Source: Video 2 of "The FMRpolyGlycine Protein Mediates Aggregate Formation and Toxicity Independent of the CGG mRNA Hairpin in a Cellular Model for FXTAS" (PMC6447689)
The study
FXTAS is a neurodegenerative disorder caused by a CGG-repeat expansion in the 5′ UTR of FMR1. The repeat RNA can fold into a hairpin and can also be translated into a polyglycine protein, FMRpolyG. The authors use cultured cells to compare FMRpolyG made from an mRNA with the CGG repeats (wtHP-99Gly-GFP) with FMRpolyG made from an mRNA with other glycine codons and no CGG repeats (mutHP-90Gly-GFP).

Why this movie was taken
It is the live-imaging record for the construct without CGG repeats; a companion movie shows the other construct. Live HEK293 cells were transiently transfected with mutHP-90Gly-GFP about 4 h before imaging began. Green is GFP fused to the C-terminal end of FMRpolyG; grey is a transmitted-light view of all cells (it looks like phase contrast, but the paper does not say). Single panel, one field, one image every 4 min for about 12 h. The red clock at upper right gives time since imaging began, not since transfection. Scale bar 30 µm.

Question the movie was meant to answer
Does GFP signal become visible in these cells, when, and how is it distributed?

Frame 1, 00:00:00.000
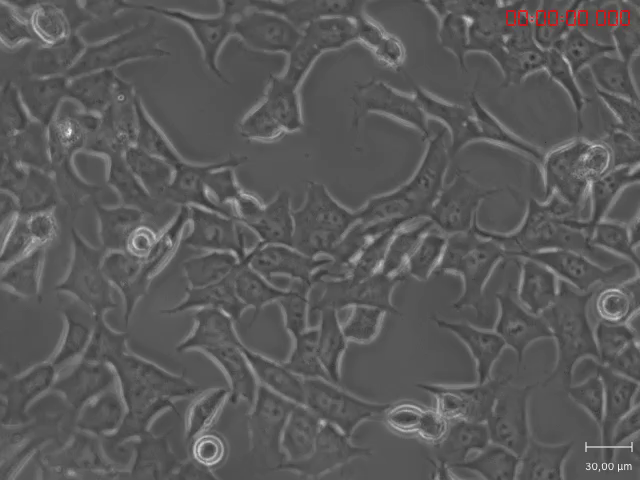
These HEK293 cells have taken up a plasmid about 4 h ago, and none yet carries visible FMRpolyG-GFP. To get there, a cell must move plasmid DNA from endocytic vesicles into its nucleus, transcribe it, export the mRNA and translate it, and then the GFP must fold and mature. Because GFP sits at the C-terminal end, signal should mean that ribosomes have read through the polyglycine stretch in frame. The mRNA here encodes about 90 glycines without CGG repeats, so the experiment asks what the protein does without the repeat RNA and its hairpin. In FXTAS tissue and in other cell models, FMRpolyG gathers into inclusions, often nuclear; whether it stays diffuse or forms foci here remains to be seen.

The culture looks largely healthy: most cells are flat, spread and joined in a branching, subconfluent network, with tapered processes reaching into bare substrate and nuclei with dark nucleoli visible in many. A few rounded, refractile cells are probably in mitosis or loosely attached, and some granular ones may be stressed or dying; one frame cannot separate these. The missing GFP fits the normal expression lag, but protein below detection, or cells that received no plasmid, would look the same.

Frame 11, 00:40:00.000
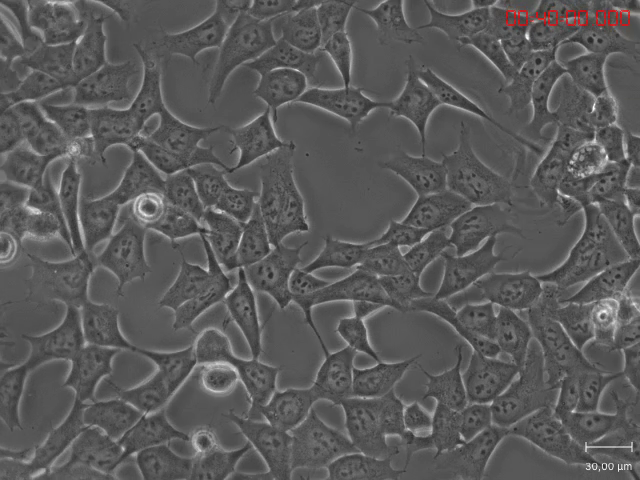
The cells still show no GFP, so 40 min into imaging (about 4 h 40 min after transfection) FMRpolyG-GFP remains below detection. This fits the expected lag in transcription, translation and GFP maturation, but cannot show which step is limiting.

Meanwhile the cells stay motile and in contact: they extend and withdraw processes, and some now bridge the upper border of the central gap, so the open spaces change shape. This crawling probably depends on actin-driven protrusion and adhesion turnover. Nucleoli look crisper across the field, most likely from a focus change rather than nucleolar remodelling.

The rounded cells now separate into different behaviours. A ball at lower left cleaves about 16 min in, so at least some had rounded for mitosis; one daughter flattens within about 20 min while the other is still round. A ball at the right edge probably splits too. The cluster near the lower centre flattens back into the network within about half an hour, as daughters do after mitosis, although its own division was not seen. Two adjoining cells at lower left have newly rounded up, possibly to divide. Near the right edge, another rounded cell becomes coarsely granular, suggesting stress or death, with no visible FMRpolyG to blame.

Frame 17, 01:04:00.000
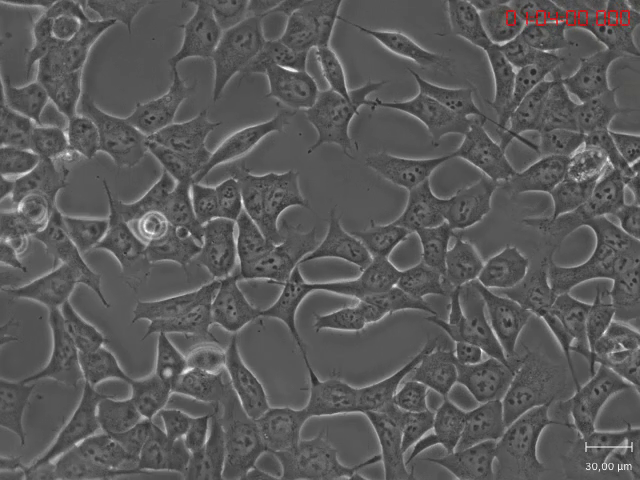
The cells still make no detectable FMRpolyG-GFP about 5 h after transfection, so the movement here cannot be attributed to visible reporter accumulation.

The culture keeps remodelling by crawling. Cells push processes into the gap at left, while others advance into the central space from above and below, probably by actin-driven protrusion. In the lower central gap, a cell stretched between two strands loses its lower hold, recoils, rounds up, then spreads along the upper strand, all within about 16 min. That sequence suggests actomyosin tension pulling against a failing adhesion, followed by reattachment; the rounding is too brief for mitosis.

At lower left, the larger and more refractile of the two rounded cells flattens within minutes without a visible division, so mitosis is less likely for that one. The cell pressed against it stays rounded throughout, as a mitotic cell would. Another cell further up stays round and refractile throughout, and could be arrested in mitosis or weakly attached. The granular cell near the right edge persists, still consistent with stress or death.

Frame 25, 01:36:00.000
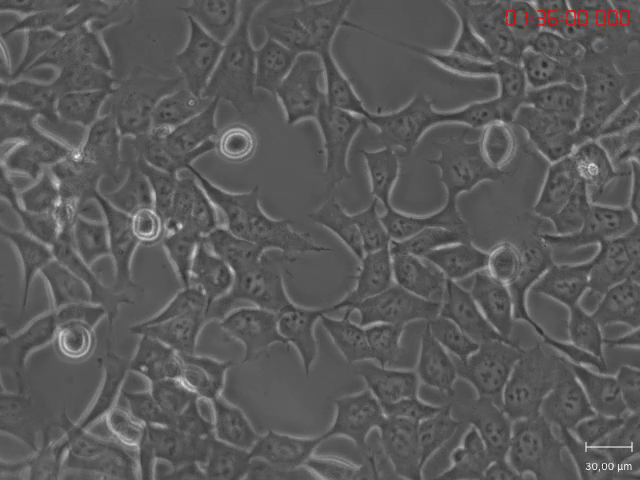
The cells still make no detectable FMRpolyG-GFP about 5 h 36 min after transfection, so nothing here can be tied to visible reporter.

What changes is cell shape and attachment: several flat cells round up within about 20 min. A spindle-shaped cell at the upper border of the central gap shortens, briefly trails a tail, then becomes a refractile ball. Another at lower left pulls in and rounds within about 8 min, and two more round up right of centre. Cortical actomyosin contraction with loss of adhesions probably drives this, most likely as cells enter mitosis, since one rounded cell has already been seen to cleave; detachment remains possible, because others respread undivided. At lower left, the cell that had stayed rounded is replaced within about 4 min by smaller rounded bodies, perhaps its daughters. The cell at left that has stayed round for over an hour still has not divided, which favours arrest or weak adhesion over normal mitosis.

The thin process spanning the lower central gap also lets go and retracts, so neighbouring gaps merge. The granular cell near the right edge shrinks to a compact, bright cluster, strengthening the case for death, although partial respreading beneath debris is possible.

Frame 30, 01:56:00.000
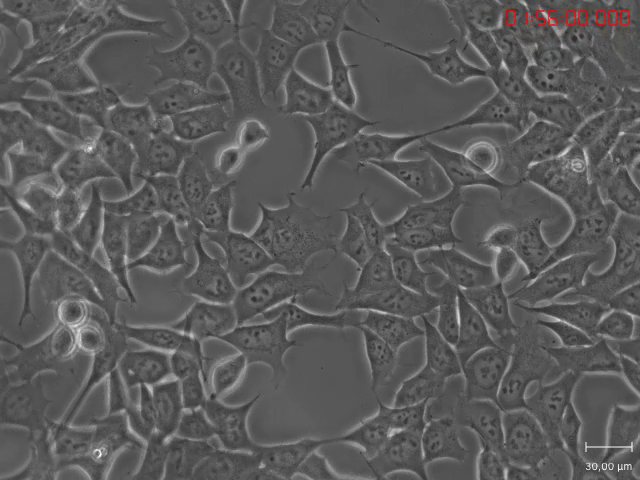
Several cells now complete mitosis, although FMRpolyG-GFP remains undetectable about 5 h 56 min after transfection. Three cells that had recently rounded each pinch into two within about 4-8 min: one in the central gap, one at lower left and one right of centre. They had therefore rounded for mitosis. An actomyosin ring probably drives the cleavage, and the central daughters are already flattening while still linked, perhaps by a midbody bridge. A neighbour of the lower-left pair rounds up next, possibly entering mitosis, while another cell at upper right stays round and undivided.

These divisions show that the culture is still cycling. In HeLa and U2OS cells, transfected plasmid enters the nucleus as the envelope re-forms at the end of mitosis and is expressed only afterwards (PMC8776997), but whether these cells carry plasmid is unknown.

The long-rounded cell at left flattens without visible division, favouring weak adhesion over arrest. The granular cell near the right edge now looks flatter around a bright remnant, so respreading beneath debris becomes more plausible than death.

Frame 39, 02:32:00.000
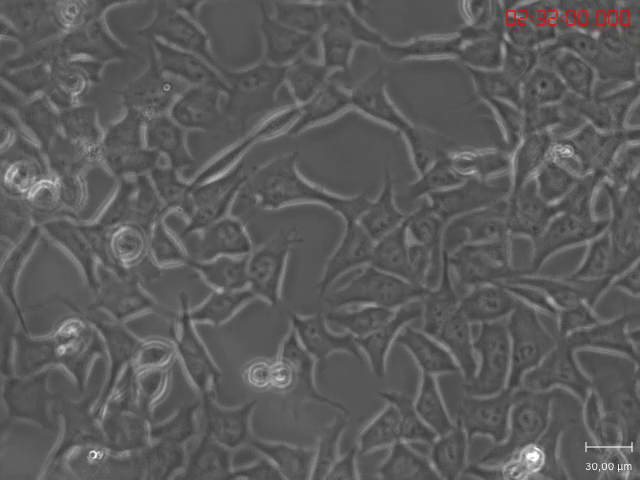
The cells still show no FMRpolyG-GFP about 6 h 32 min after transfection, but they keep cycling, and one mitosis can now be followed almost from start to end. A cell beside the lower central gap rounds up just after the last note, stays a refractile ball for roughly 25 min, then cleaves into two by this frame. That timing fits spindle assembly and chromosome alignment before actomyosin furrowing, though the chromosomes are not visible.

The round cell at upper right becomes bean-shaped about 8 min in, is two rounded bodies soon after and then flattens, so it too probably divided. A ball at lower right also splits by about 02:24.

The earlier central daughters respread within about 10 min into a taut, spindle-shaped pair bridging the gap, still joined by a narrow neck. They probably crawl apart faster than abscission severs the midbody.

Another cell at left rounds up and remains undivided. At lower left, the earlier daughters flatten while their rounded neighbour becomes granular and highly refractile, and a bright body appears at lower right; either could be a dying cell or debris. Fading nucleoli most likely reflect defocus.

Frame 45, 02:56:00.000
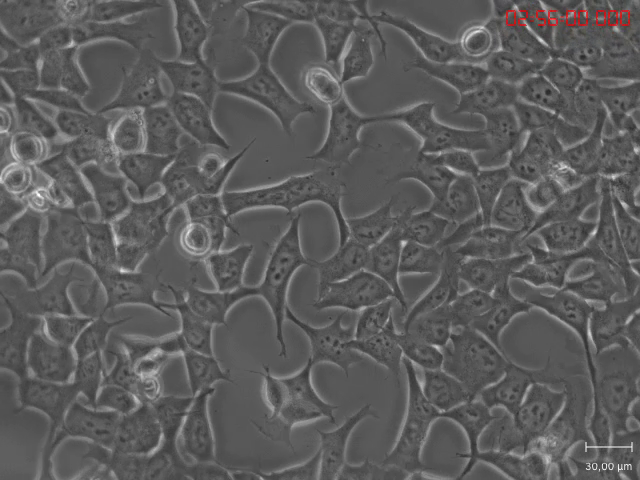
The cells still make no detectable FMRpolyG-GFP about 6 h 56 min after transfection, while they continue to divide. The rounded cell at left cleaves about 8 min into this interval, and its daughters flatten into the network within roughly 12 min. Their neighbour then rounds up within 4-8 min, probably entering mitosis, as does a cell at the upper border of the central gap, which is now elongating. At lower left, another rounded cell lengthens and appears to pinch in two.

The daughters in the lower central gap respread one after the other, suggesting that each rebuilds its adhesions independently. The taut pair bridging the central gap separates and its ends pull back, so the neighbouring spaces merge; crawling traction probably broke the link, though completed abscission would look similar.

The bright clusters at lower left and lower right largely flatten, making my earlier suggestion of death less likely. The sharper nucleoli probably reflect recovered focus.

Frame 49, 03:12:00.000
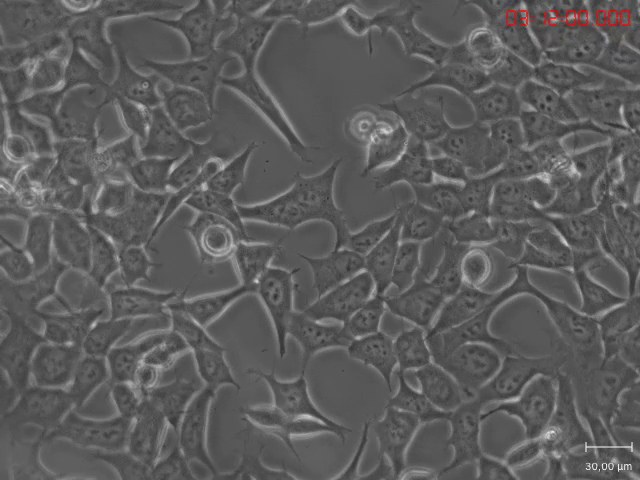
The cells still make no detectable FMRpolyG-GFP about 7 h 12 min after transfection, while division and traction keep reshaping the culture. The elongated cell at the upper border of the central gap cleaves within 4-8 min into two small rounded daughters, supporting mitosis. They stay rounded and perched on a flat neighbour, so respreading here is slower than in earlier pairs.

That neighbour then loses its links to the cells above and below, recoils to the right within about 8 min, briefly bunches up, and begins spreading again. The gaps merge as a result. Actomyosin tension probably pulled it away once its contacts failed, and mitotic rounding beside it may have weakened them. A cell on the opposite side stretches thin toward the freed space.

Right of centre, another cell rounds up within about 8 min, probably entering mitosis, while the round cell left of the gap remains undivided. The lower-central daughters are now two spread spindles.

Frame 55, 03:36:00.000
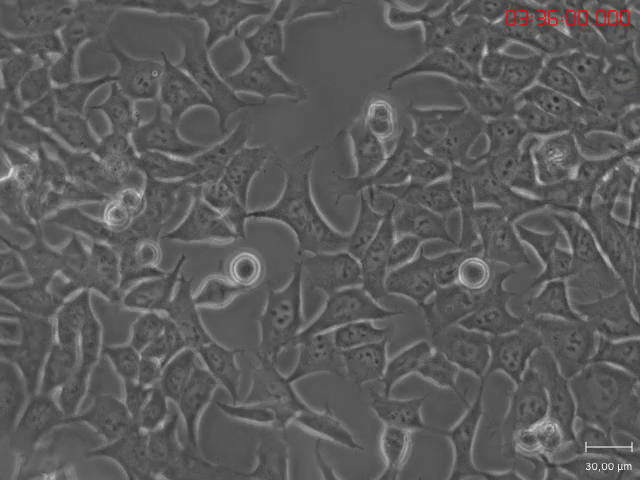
The cells still make no detectable FMRpolyG-GFP about 7 h 36 min after transfection, but they pass through mitosis at different speeds. The round cell left of the gap finally cleaves about 4 min in, and its daughters flatten within another 12-16 min, confirming mitosis. A cell further left rounds up, then pinches in two after only about 12-16 min, whereas the one right of centre stays a refractile ball for over 24 min; spindle assembly and checkpoint release probably differ in duration. A flat cell beside the central gap also rounds up within about 8 min, likely entering mitosis.

Traction fails elsewhere: the thin cell stretching from the opposite border releases its tip and recoils within about 4 min, so the space reopens. A spindle-shaped cell at left shortens into a small ball, which could be detachment or mitotic entry. The upper-border daughters remain rounded, their respreading still delayed, while refractile bodies at lower right enlarge, with division or stress both possible.

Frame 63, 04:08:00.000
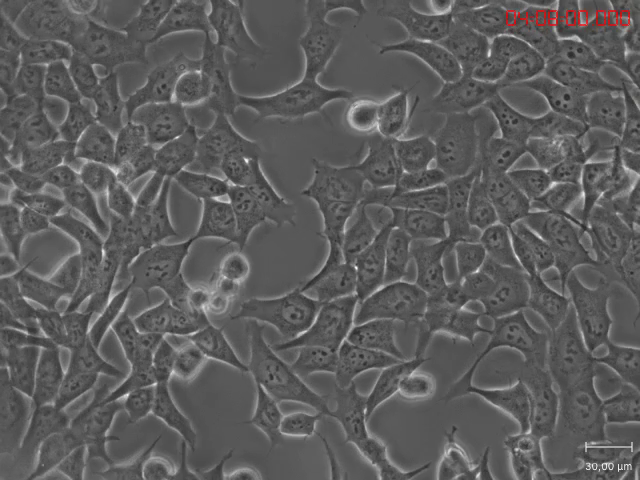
The cells still make no detectable FMRpolyG-GFP about 8 h 8 min after transfection, yet mitosis continues in several places. The round cell left of the lower central gap pinches about 16-20 min into this interval. Its flat neighbour, rounded within the first 12 min, appears to split about 16-20 min later, leaving a cluster of four small rounded bodies. Two adjacent mitoses fit best, although fragmentation of a dying cell is not excluded. The long-rounded ball right of centre leaves two bodies within about 8-12 min, one flattening before the other, so it probably divided too. A cell near the lower edge also cleaves and respreads within minutes. Another, right of the lower gap, rounds up and is now elongating, perhaps in anaphase.

The upper-border daughters finally flatten, but a cell in that group then becomes a refractile ball within about 8 min, through mitotic entry or lost adhesion. The small ball at left respreads without visible division, favouring detachment.

Crawling and tension still compete: the bridge across the central gap breaks and retracts, while a spindle-shaped cell extends across the space above. The refractile bodies at lower right largely flatten, weakening the case for death.

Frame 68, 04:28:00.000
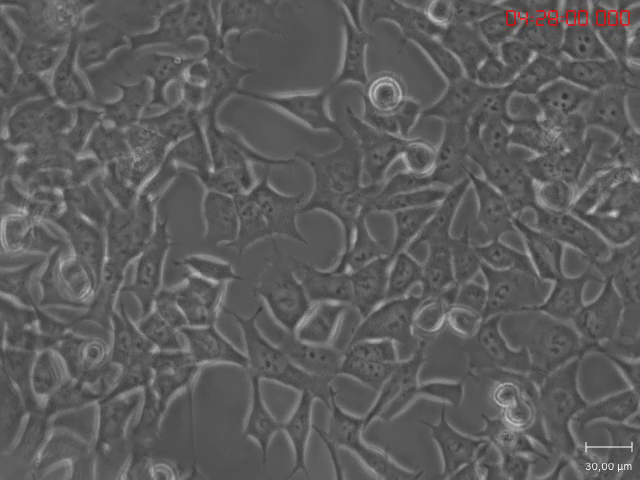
The cells still make no detectable FMRpolyG-GFP about 8 h 28 min after transfection, but mitosis continues to completion. The four small bodies beside the central gap flatten into attached cells within about 20 min, which supports two neighbouring divisions and argues against fragmentation of a dying cell. The elongated cell right of the lower gap cleaves within 4 min and its daughters spread almost as quickly, confirming anaphase. Two more cells divide late in the interval: one right of the lower centre, and one at lower right that had been rounded for about 8-12 min.

Others are probably entering mitosis, including several rounded cells at left and one below the upper-border ball. That ball stays undivided for at least 20 min, compatible with prolonged mitosis or weak adhesion.

Between divisions, cells from both sides of the central gap spread until they touch, partly dividing the space. Softer cell detail, especially at left, reflects focus drift, so fading nucleoli there cannot be read as nuclear change.

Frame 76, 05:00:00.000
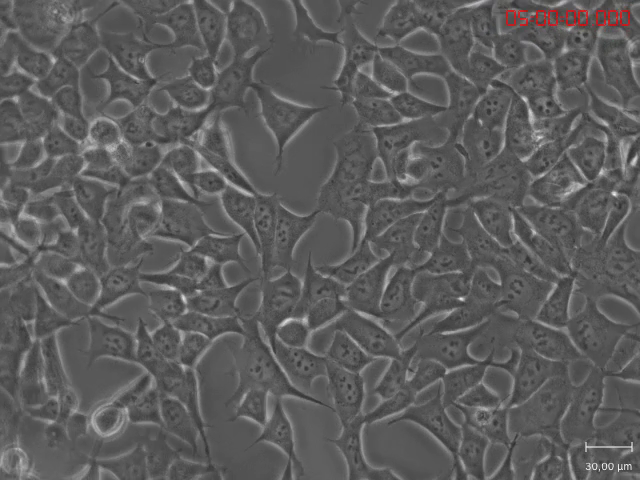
The cells still make no detectable FMRpolyG-GFP about 9 h after transfection, but several finish mitosis. Two of the rounded cells at left pinch into pairs within 4 min and flatten within about 8 more, confirming that they had rounded to divide. Both earlier late-dividing pairs, right of lower centre and at lower right, also respread. In the lower centre, two adjoining rounded bodies appear and flatten within about 12 min, probably daughters of another division.

The upper-border ball becomes irregular within 4-8 min and then leaves a ball about half its former size beside newly flattened cells; this too spreads within the next 12 min. That fits a division whose daughters respread one after the other, and it helps close the space there. The rounded cell below it shows a dark central bar, probably aligned chromosomes, about 12 min in, and is two bodies about 8 min later, one flattening first. A new refractile ball at lower left may be entering mitosis.

Traction breaks the contact that had partly divided the central gap. The spindle-shaped cell above it then narrows, swings round and spreads into a three-pointed form, probably as protrusion and contraction act through new adhesions.

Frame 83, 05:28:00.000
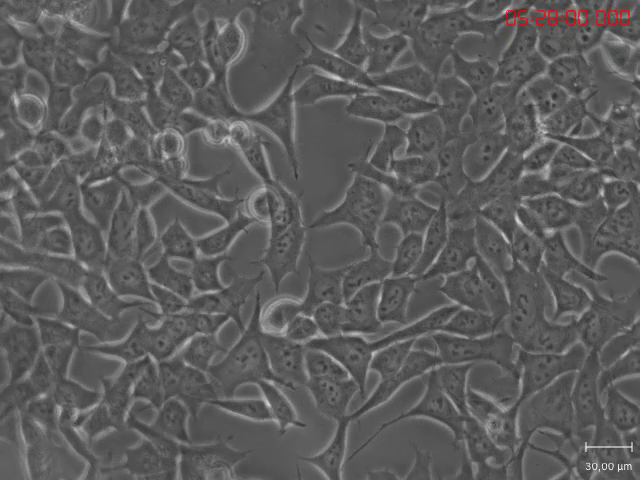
The cells still make no detectable FMRpolyG-GFP about 9 h 28 min after transfection, but they remain strongly mitotic. At left, a rounded cell pinches in two within 8 min and its daughters are flat about 12 min later. The refractile ball at lower left also splits and respreads, confirming that it was in mitosis, and a rounded cell at upper left appears to do the same. On the left border of the central gap, a spread cell rounds up over 4-12 min, elongates, then cleaves by this frame, about 25 min in all, as expected for spindle assembly followed by anaphase and furrowing.

Others are probably entering mitosis: a second cell further down that border, one in the lower centre, and new balls at the top and far left. A two-lobed body near the fresh daughters could be a dividing cell or two neighbours.

The three-pointed cell attaches to the left border and draws out a long tail, while spindle-shaped cells from the opposite side reach it, probably by protrusion, and bridge the upper gap.

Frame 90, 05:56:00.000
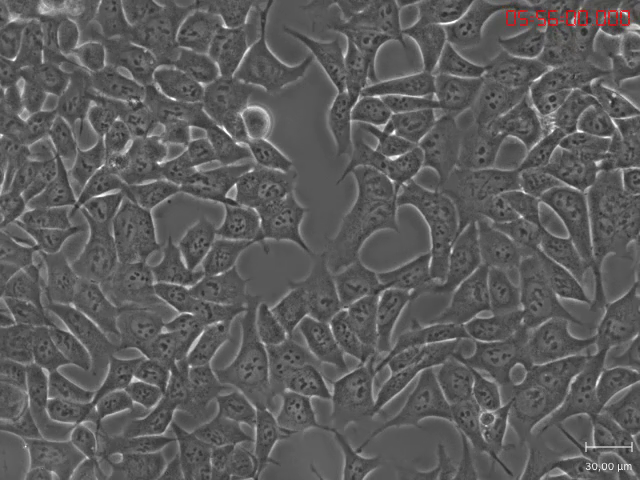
The cells still make no detectable FMRpolyG-GFP about 9 h 56 min after transfection, while a cluster of mitoses finishes and most daughters rejoin the network. The lower-centre cell cleaves within about 8 min, as does the rounded cell at the top, and the one further down the left border of the central gap appears to do the same. The lower-centre and border cells are flat again within about 20 min. The two-lobed body at left resolves into two adjacent cells that respread, favouring division, and the earlier border daughters also flatten.

The three-pointed cell withdraws its long tail and becomes a refractile ball within about 8 min, then stays round and undivided for 20 min. Mitotic entry is likely, with adhesion loss still possible. As it rounds, the upper bridge is lost and cells from the opposite side shift back, so the gap reopens there. Lower down, spreading cells enclose a new space. Crisper nucleoli most likely reflect recovered focus.

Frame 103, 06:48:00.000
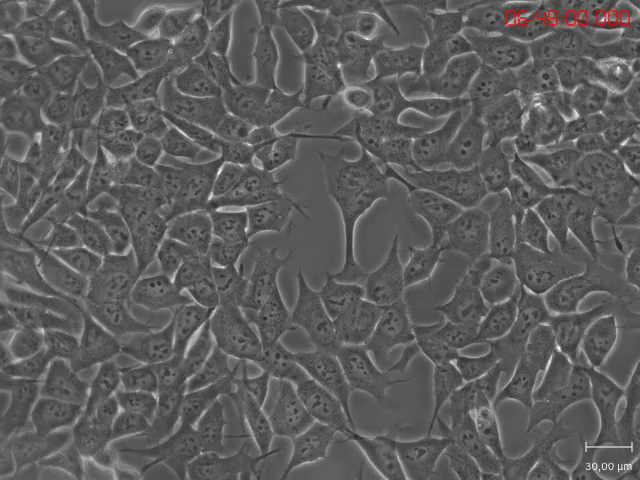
The cells still make no detectable FMRpolyG-GFP about 10 h 48 min after transfection, while mitosis and crawling continue. The refractile ball that formed from the three-pointed cell pinches into two within 8-16 min, confirming mitotic rounding after more than half an hour as a ball. Its daughters flatten over the next half hour or so. By then a thin, straight process spans the upper central gap from that site to the opposite border, probably a protrusion pulled taut once it attached, though a stretched link between cells is possible.

At lower right a spread cell draws in over about 8 min, stays a ball for about 12, cleaves at about 06:32 and is largely flat some 8 min later; one near the upper right seems to follow a similar course. A granular, refractile cell at the far upper right shows no clear cleavage, so division or stress remains open. Two newly rounded cells near the top of the gap may be entering mitosis.

Cells left of the gap quickly spread across a bare pocket. On its right border, a broad cell narrows to a long stalk still anchored below, suggesting body contraction against a persistent adhesion.

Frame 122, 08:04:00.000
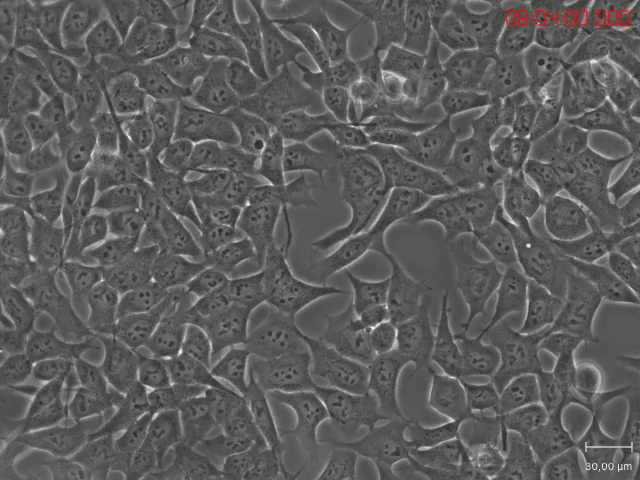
The cells still make no detectable FMRpolyG-GFP about 12 h 4 min after transfection, longer than simple expression lag usually needs, so low uptake, low expression or poor detection in this field become more plausible.

Mitosis continues, and one can now be followed by its chromosomes. Below the central gap, a cell loses its dark nucleoli and rounds up; by 07:20-07:24 a dark bar, probably the metaphase plate, crosses its middle and persists to about 07:36. At 07:40 two parallel bars lie apart, as in anaphase, and 4 min later two daughters have formed, each with its own bar; they are still compact now. Beside the bright debris at right, another rounded cell probably divides and respreads. At the top of the gap, a spread cell next to the refractile ball rounds up independently and is now cleaving, while the ball itself stays undivided. A new ball at lower right may be entering mitosis.

The stalked cell on the right border thins its anchor until it releases and recoils, then spreads downward again with a neighbour, dividing the gap. A large space opens at right but is mostly covered within about 12 min, and the narrow upper gaps close, as expected from crawling plus proliferation.

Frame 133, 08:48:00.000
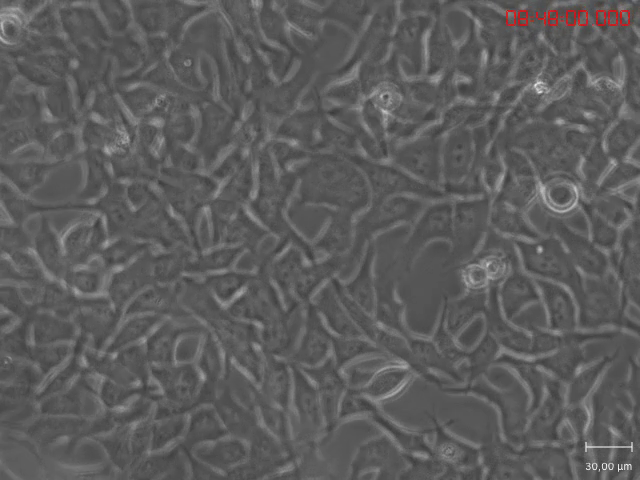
The cells still make no detectable FMRpolyG-GFP about 12 h 48 min after transfection. An abrupt field-wide focus shift blurs nucleoli and borders midway, so small or weak GFP foci could now be harder to detect.

Mitosis continues. The compact daughters below the central gap flatten within about 8 min. Right of the gap, a spread cell rounds up within 8 min, stays a ball for about 20 min, then cleaves just before this frame, again matching spindle assembly followed by furrowing. The lower-right ball becomes notched and flattens within about 20 min, probably after dividing. A large flat cell at right contracts into a ball over roughly 16 min, probably entering mitosis; neighbours then largely cover the space it vacated. Another ball appears at far upper left.

At the top of the gap, the cleaving cell is two rounded daughters by 08:08, and these flatten within about 8-12 min. The older ball beside them never divides and stays round, textured and refractile, so a failing or weakly attached cell is now likelier than mitosis. Cells spread across the upper central gap, while bare substrate opens near the lower border, as traction keeps redistributing the sheet.

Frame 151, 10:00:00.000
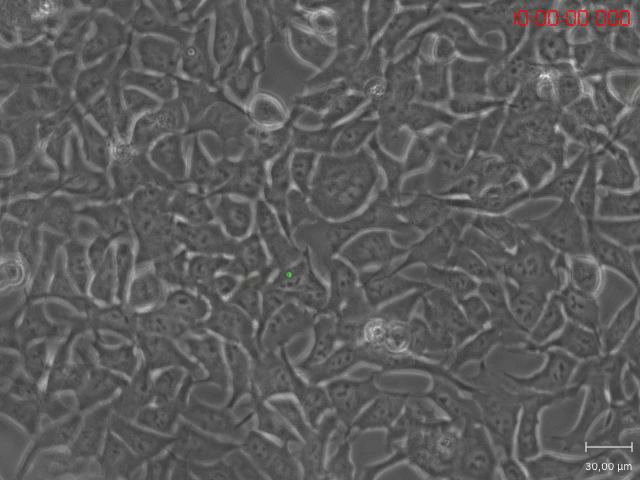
One cell now carries detectable FMRpolyG-GFP, about 14 h after transfection: a single compact focus, about 3 µm across as displayed and without an obvious diffuse halo, beside the remnant of the central gap. Nothing is detectable there at 09:40; a trace appears at 09:44, a compact spot by 09:48, and its total signal then rises several-fold within 12 min. Such a fast rise at one point suggests that protein below detection has condensed or aggregated and keeps recruiting more; rapid local accumulation, or a focus moving into the focal plane, could look similar. If it is genuine reporter, this construct can form a focus without CGG repeats. Nuclear or cytoplasmic location is unclear, and an autofluorescent particle is not fully excluded.

The host cell remains spread among its neighbours, with no obvious distress. Elsewhere, the large ball at right divides at about 08:52, and the earlier daughters right of the gap flatten within about 35 min. The undivided ball at the top shrinks to a small granular remnant, which suggests death. A lower-central cell rounds up within 12 min and becomes two-lobed about 16 min later, but stays compact and partly granular for more than 40 min, suggesting delayed respreading or damage. Spreading cells largely close the former central gap, while new balls may be entering mitosis.

